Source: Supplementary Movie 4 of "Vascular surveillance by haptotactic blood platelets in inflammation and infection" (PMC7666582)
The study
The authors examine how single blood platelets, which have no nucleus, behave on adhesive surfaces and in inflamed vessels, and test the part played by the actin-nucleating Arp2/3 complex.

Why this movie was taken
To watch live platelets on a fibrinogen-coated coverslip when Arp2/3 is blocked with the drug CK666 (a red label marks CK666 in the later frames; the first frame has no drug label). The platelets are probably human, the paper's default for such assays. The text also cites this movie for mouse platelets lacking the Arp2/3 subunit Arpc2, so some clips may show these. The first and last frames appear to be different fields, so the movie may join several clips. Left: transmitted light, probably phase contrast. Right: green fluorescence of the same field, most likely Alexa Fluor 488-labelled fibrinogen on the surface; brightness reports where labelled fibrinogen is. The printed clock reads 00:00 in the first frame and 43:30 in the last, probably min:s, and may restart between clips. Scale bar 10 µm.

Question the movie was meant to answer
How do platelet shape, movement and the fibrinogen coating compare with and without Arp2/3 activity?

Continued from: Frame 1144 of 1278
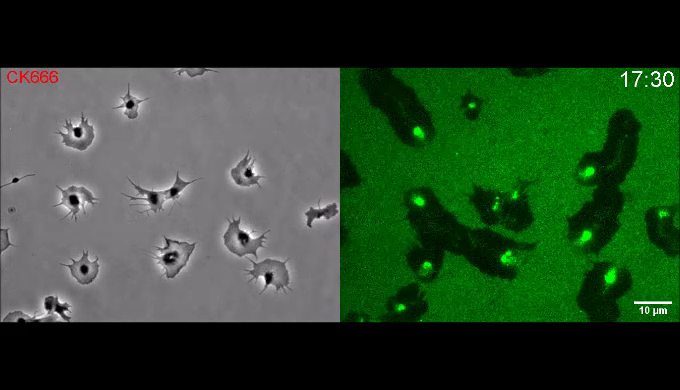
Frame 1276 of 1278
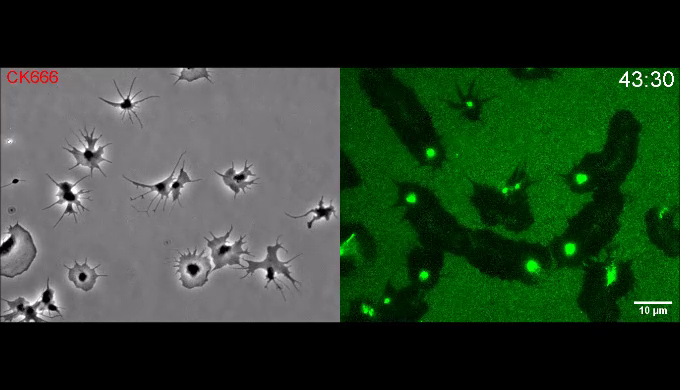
Under the CK666 label, crawling fades unevenly as the fronts become spiky. The middle-right platelet carries its clump about 4 µm into intact coat by 30:30, then little more than 1 µm by the end. The upper-left one travels about 6 µm, slowing as its sheet breaks into arms. The lower-central platelet keeps going, about 7 µm in all, condensing its loose fibrinogen into one round clump and meeting the middle-right cell; only a faint ridge of coat separates their tracks. Four other former migrators manage 2.5 µm or less in these 26 min, and the lower-right clump hardly moves while its sheet splits into arms. Some established migrators can therefore keep moving with a jagged front, probably on residual sheet, linear actin and myosin IIA pulling. Since CK689 cells also slowed with time, not all of the slowing need come from the drug.

The small top platelet loses its sheet, becomes a star and strips dark rays beneath its arms, while the tethered pair draws its two clumps closer, so contraction clearly continues. A late-arriving platelet at the left edge spreads a broad, smooth lamella with the drug present. Inhibition is thus incomplete or varies between cells, as expected if CK666 spares complexes with ArpC1B (PMC11316031), the main ARPC1 isoform in platelets (PMC5382316).

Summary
Platelets grip fibrinogen or fibrin, probably through integrin αIIbβ3. Branched actin spreads the lamella, and myosin IIA probably pulls bound ligand inward. On fibrinogen, half-moon platelets given the control compound CK689 crawled up to 5.5–7 µm in 20 min, mostly in the first 9 min, carrying fibrinogen clumps and leaving stripped tracks. In CK666, three stars stayed in place for 20 min and condensed fibrinogen within 6–14 min, yet a newcomer made a lamella. Under blebbistatin, platelets held broad sheets for over 30 min on either substrate, without crawling and with little gathering. On cross-linked fibrin, CK689-treated platelets stayed in place, cleared pockets mostly within 12 min and built dense masses by 38:00. CK666-treated ones began spiky, some later made sheets, and they still gathered fibrin. In the last clip, polarised migrators crawled normally through 08:30. With CK666 labelled by 09:30, their smooth fronts turned jagged, then largely star-like by 43:30; three crawled on more slowly, others stalled, and most clumps stayed compact.

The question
The movie answers this partly. Shape is clearest: CK689 cells kept broad sheets while CK666 cells were stars (frames 190, 322), and half-moons became spiky in the same field (frames 1063, 1276), so continued Arp2/3 activity probably sustains the smooth lamella. Movement is less clear: the CK666 stars stayed put, but after drug addition three migrators moved another 5–7 µm and four moved 2.5 µm or less (frames 1144–1276), while CK689 cells also slowed with time. On fibrin even control platelets did not crawl. Ligand gathering persists in CK666 (frames 322, 805, 1276), whereas blebbistatin largely prevents it (frames 532, 991), pointing to myosin II. Limits are few platelets, no CK689 addition during migration, and broad lamellae in some CK666-treated cells; CK666 may spare complexes with ArpC1B (PMC11316031), the main ARPC1 isoform in platelets (PMC5382316). The cards name treatments only, and none names Arpc2-deficient platelets.

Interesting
Narrow arms alone strip fibrinogen: the small top platelet leaves dark rays beneath its spikes (frame 1276). Bundled actin may carry integrin and myosin traction. I am confident of the pattern, less of the mechanism. Traction microscopy with labelled myosin IIA, with CK666 alone or plus blebbistatin, would test it.

Two CK689-treated platelets sharing a fibrin bundle moved about 3 µm closer as their clearings joined (frame 679). Tension along a shared fibre may draw platelets together, as in clot retraction. The approach is clear but rests on one pair. Laser-cutting the fibre should make its ends recoil and stop the approach.

One CK666-treated platelet on fibrin abruptly became round and pale between 34 and 36 min (before frame 805). It could be procoagulant ballooning, lysis or light damage; my confidence is low. Annexin V, a calcium dye and a membrane-integrity dye, with light-dose and CK689 controls, would separate these.

